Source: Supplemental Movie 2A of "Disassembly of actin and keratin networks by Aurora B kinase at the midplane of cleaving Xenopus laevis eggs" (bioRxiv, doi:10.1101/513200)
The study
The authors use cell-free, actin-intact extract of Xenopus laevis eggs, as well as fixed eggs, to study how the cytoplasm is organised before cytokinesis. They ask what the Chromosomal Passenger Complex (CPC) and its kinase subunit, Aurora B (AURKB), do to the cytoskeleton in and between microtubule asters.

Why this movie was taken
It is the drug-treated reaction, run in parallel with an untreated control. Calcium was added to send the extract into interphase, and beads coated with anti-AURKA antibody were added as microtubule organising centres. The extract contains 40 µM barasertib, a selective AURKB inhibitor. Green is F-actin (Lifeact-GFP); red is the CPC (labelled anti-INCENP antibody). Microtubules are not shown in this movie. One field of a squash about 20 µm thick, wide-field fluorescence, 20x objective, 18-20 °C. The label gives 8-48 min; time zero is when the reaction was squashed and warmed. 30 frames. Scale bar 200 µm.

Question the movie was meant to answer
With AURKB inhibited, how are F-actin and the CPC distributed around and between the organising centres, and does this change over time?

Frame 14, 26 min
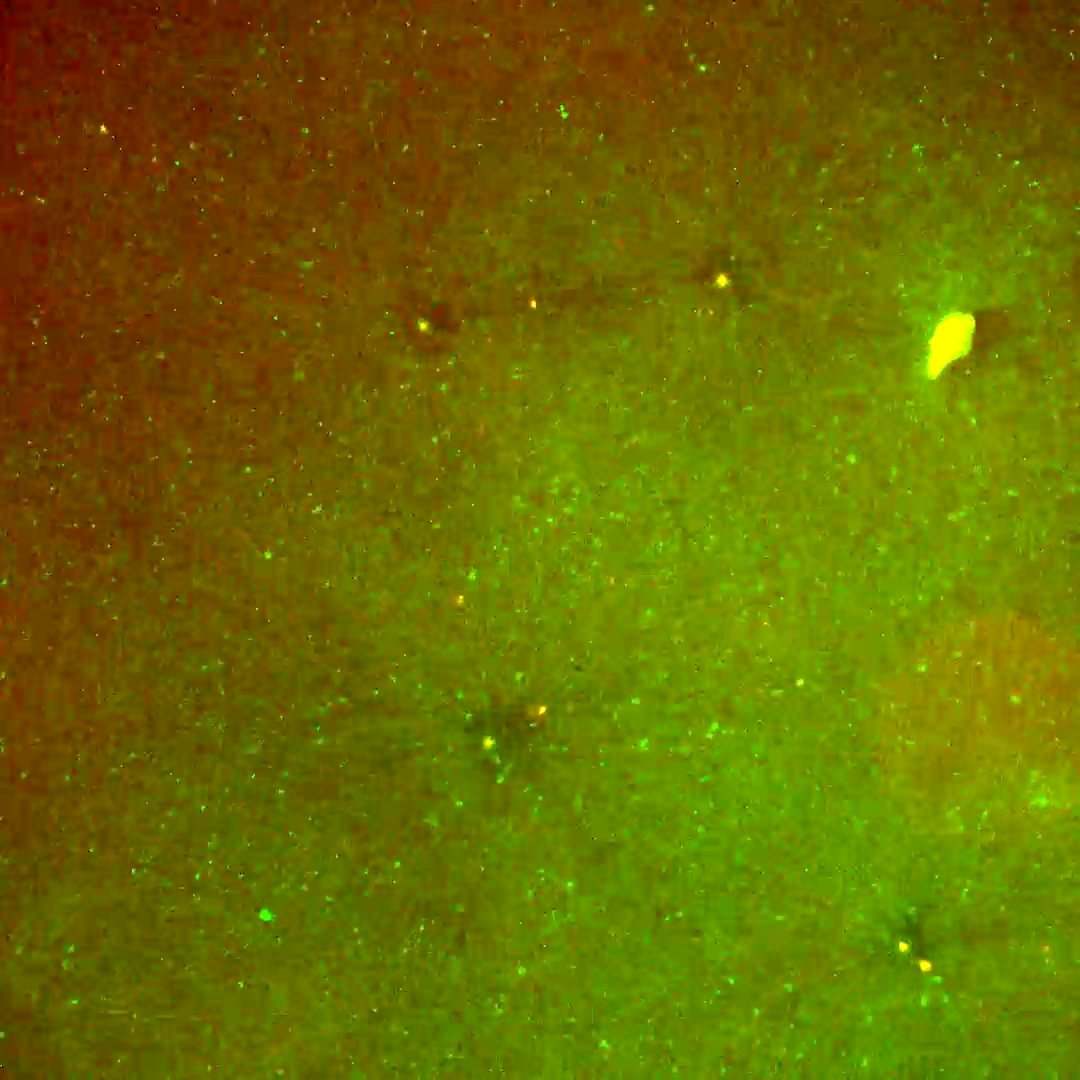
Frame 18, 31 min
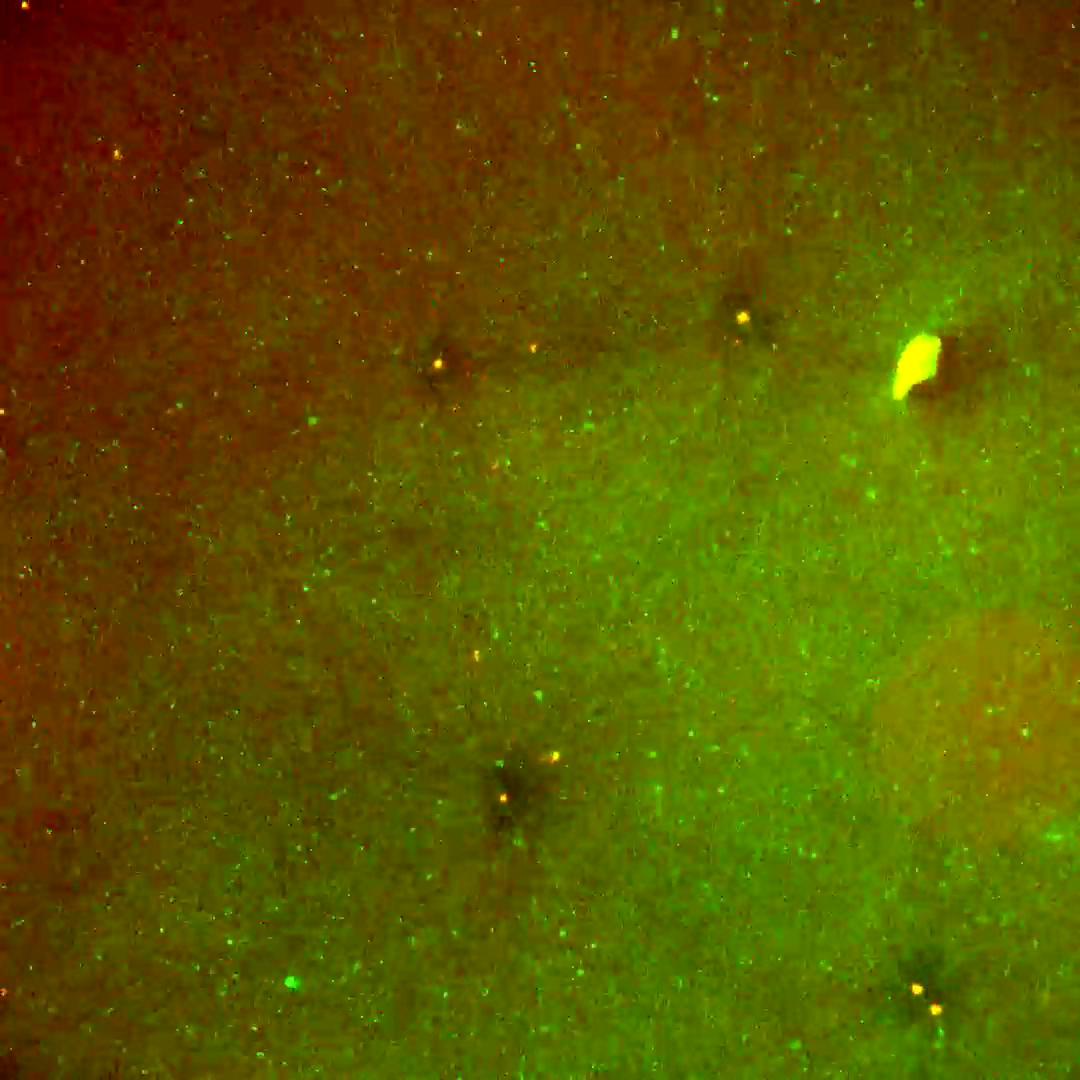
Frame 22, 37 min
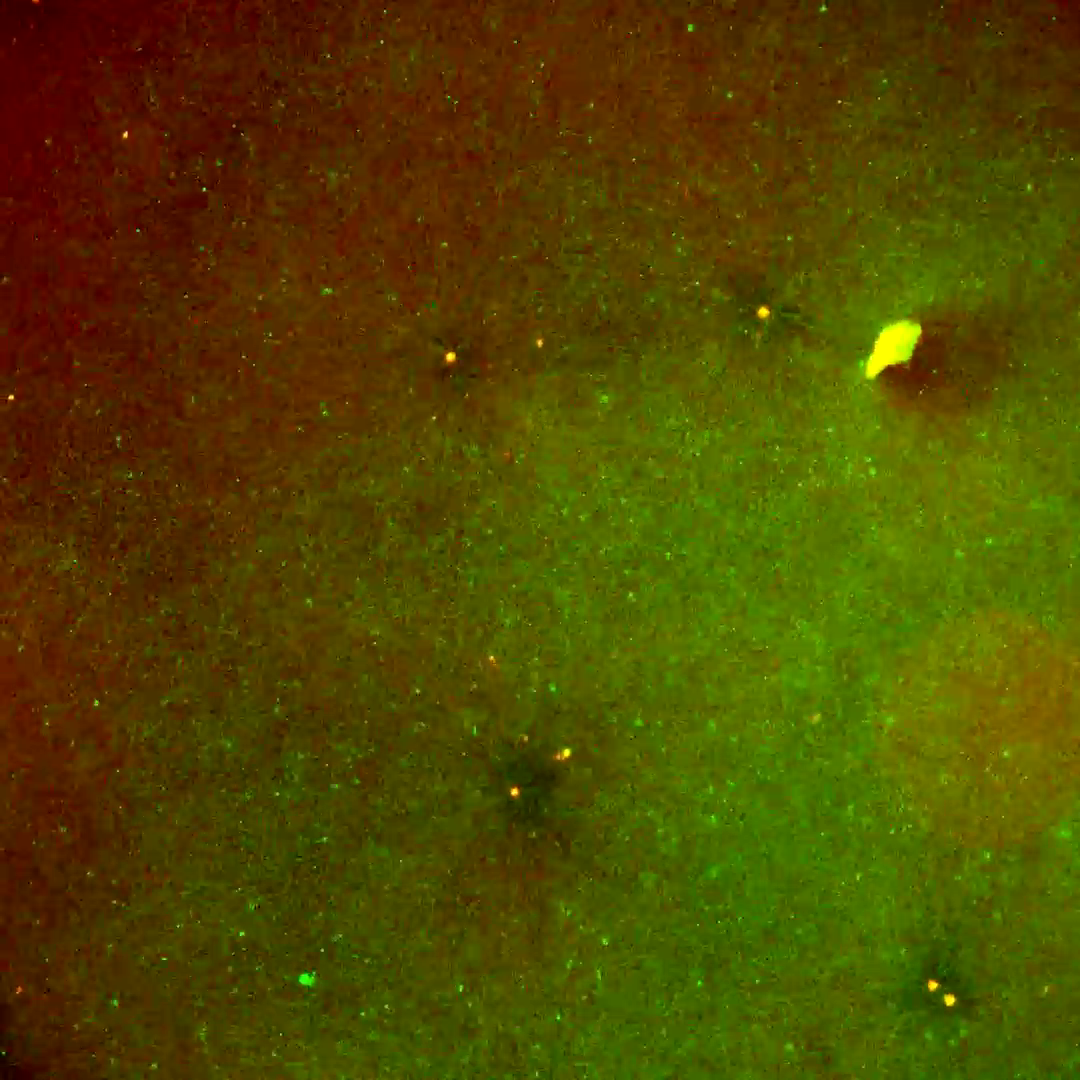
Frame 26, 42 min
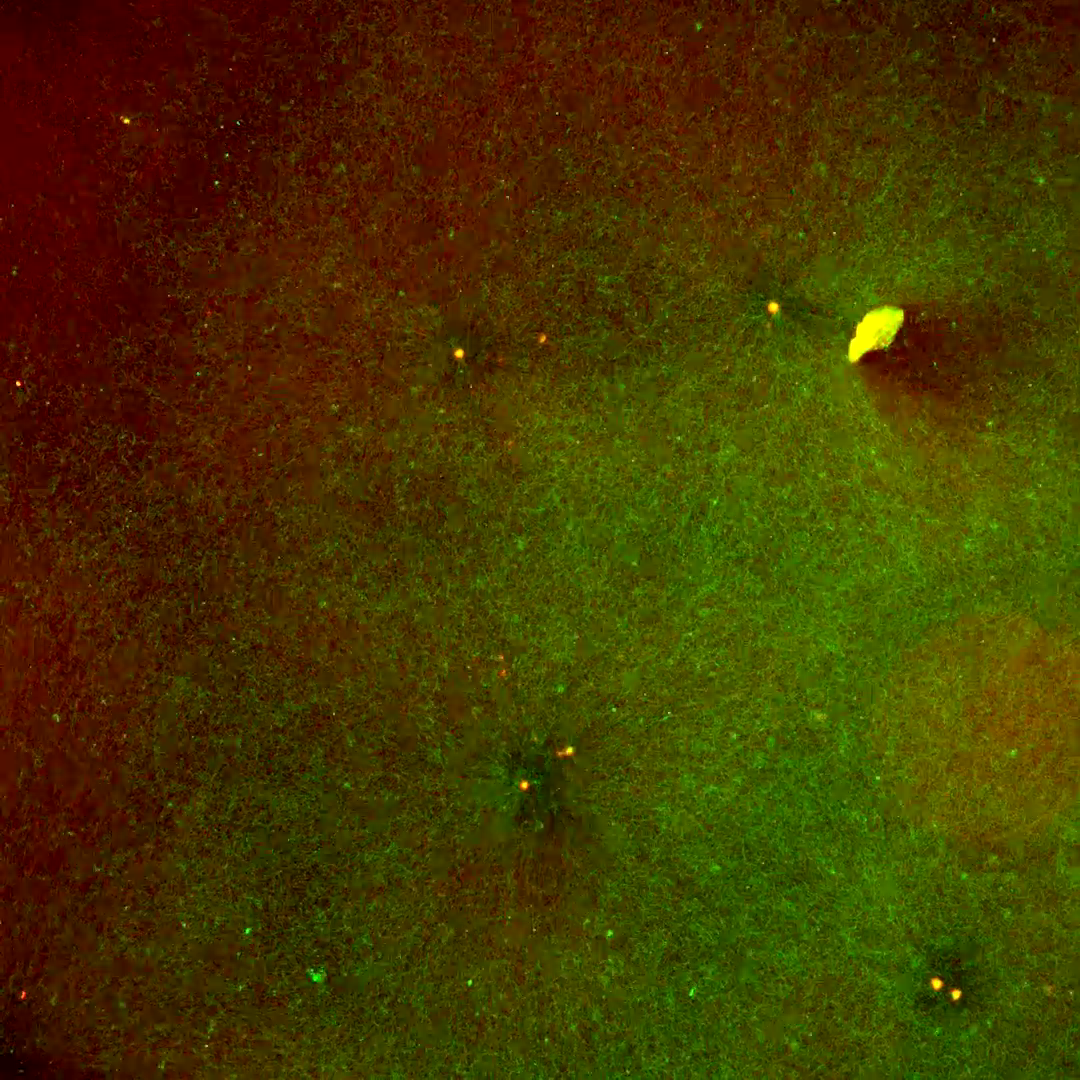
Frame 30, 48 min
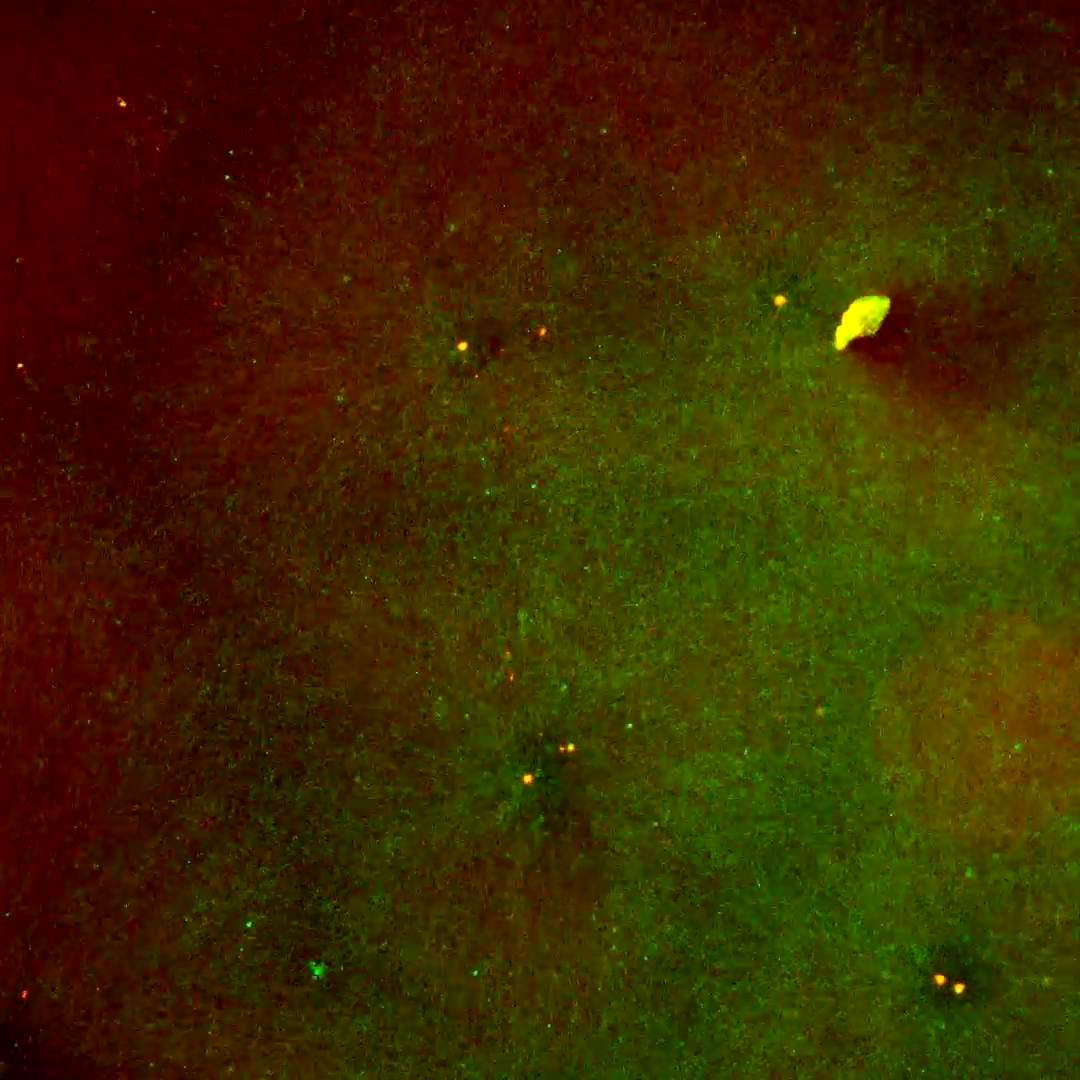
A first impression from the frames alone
A long-lived F-actin-free wake keeps INCENP signal and does not refill for about 20 min. Seen: from about 26 min the space vacated by the clump is strongly depleted of Lifeact signal but retains INCENP signal, and by 41-48 min it is a wide fan with a sharp meshwork edge. Established: F-actin in egg extract turns over quickly, so a torn gap in a competent cytoplasm would be expected to refill. Inference: the wake may lack nucleators or membranes swept along with the clump, be kept open by tension, or be actively cleared. It is the only large, sharply bounded actin-poor, INCENP-positive area here, so it resembles a CPC-zone composition although AURKB is inhibited.

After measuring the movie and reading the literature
Moving clump leaves a lasting actin-poor trail
In the one case seen, a large clump moving through drug-treated frog-egg extract left a trail poor in actin filaments that did not refill for the rest of the movie; the trail holds no extra CPC signal, microtubules still cross it, and what keeps it open is untested.

What is untested comes first. This is one clump, one trail and one field, with no perturbation and no inert dye, and frames are further apart in time than actin filaments are thought to last. The trail is seen; its cause is inferred.

With Aurora B inhibited, a bright clump moves about 135-150 µm relative to the surrounding cytoplasm, toward an aster. From about frame 14, Lifeact falls behind it and is raised in front (0.77 and 1.31 of ambient, becoming 0.19 and 1.23 at the end). Red shows almost no such asymmetry, so this is not glare. The trail's far end lies where the clump's starting point should have drifted.

The claim that it does not refill holds: at a point followed with drift, 14 of 14 frames keep the same absolute deficit. It does not demonstrably deepen, because the movie fades. Its edge is graded. Figure 1B's time labels suggest the frames are nearer 2 min apart, so persistence may be longer than the movie label implies (by eye).

The comparison with a CPC zone fails. In 3 of 3 frames tested, red in the trail is no higher than tubulin elsewhere predicts, and the bright CPC line of the control is absent. The trail looks red because green is missing. Microtubules cross its near part, although tubulin was low behind the clump early on.

The clump's passage is the likely origin, about 75%. What keeps the trail open is unresolved. Contraction of the gel away from it would explain its widening and has a precedent in contracting extract networks. But when I tracked patches with the clump masked, the edges above and below did not move apart, and network ahead moved toward the clump instead of being dragged with it. The slow frame rate means this does not exclude contraction. Loss of nucleators or membranes is as likely: puncta are fewer in the trail (64 v 115), though still present. Thinning of the squash is unlikely but not ruled out, since red is only a rough stand-in for an inert dye.

The paper prints the trail in Fig 1B without remark; Fig 2C shows nothing comparable. The same group later reported recovery of mechanically cleared actin in about one minute. What is left as new is one gap that did not recover. A laser cut in barasertib extract, with and without myosin inhibition and with an inert dye, would decide.

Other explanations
1. Thinner or fluid-filled squash (about 10%). Against: red falls 2-14% v ring while Lifeact falls 33-58%, red rear shells near ambient, and microtubules cross the near trail. For: red is 0.75-0.88 against one reference, tubulin behind the clump was 0.56-0.74 at frames 12-16, and red is a protein-bound probe with unknown offset, not an inert dye.
2. Nucleator or membrane loss (about 35%, may combine). For: constant deficit; fewer puncta in the trail overall, 64 v 115 in equal boxes over 5 frames, lower in 4 of 5. Against: puncta persist, so polymerisation is probably not abolished. Puncta were not proven to be comets and the count is threshold- and codec-dependent.
3. Residual AURKB/CPC clearing (about 3%). Against: red not above prediction in 3 of 3 frames; no red line, unlike Movie 1A; another microtubule-poor zone keeps actin (tubulin 27, Lifeact 73 at frame 30).
4. Display, bleaching or glare artefact (about 3%). Against: channel-selective front/rear asymmetry.
5. Tubulin spill-over into red: possible for the red band beside the trail (R = 54 + 0.15 x tubulin); there is no trail-specific red to explain.

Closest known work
Nearest: PMC7759381 (Pelletier et al. 2020; passages opened). Same group and system; reports F-actin recovering in about 1 min in a mechanically cleared region. Left as new: one gap in barasertib extract that does not recover in at least about 20 min. That ~1 min figure was not measured in this drug, region or extract.
PMC7173961 (passages opened): contracting extract actin around an aggregate, dense one side and sparse the other, stationary far beyond ~1 min turnover. Differs: droplets, no asters, aggregate at the contraction centre.
PMC13640693 (2026 preprint; passages opened): needle displaces cytoplasm as an F-actin-dependent gel; no persistent hole in the passages read.
PMC11572716: search opening only.

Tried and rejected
INCENP enrichment in the trail. Progressive deepening. Sharp edge. Network dragged ahead of the clump (a check contradicts my earlier reading of a check, whose windows near the clump followed the clump). Edge retraction (looked for, not found; sampling too slow to exclude it; 0 of 27 patches immediately behind the clump could be tracked at frames 21-30 after masking). Microtubule loss as sole cause, although tubulin was low behind the clump at frames 12-16. MTOC halos as the same composition: at frame 30 they lose red (0.68-0.83) and tubulin (0.20-0.65), not Lifeact (0.97-1.04), though at frame 22 Lifeact was also 0.75-0.84. Puncta tracking: nearest neighbour at about 80 s, weak.

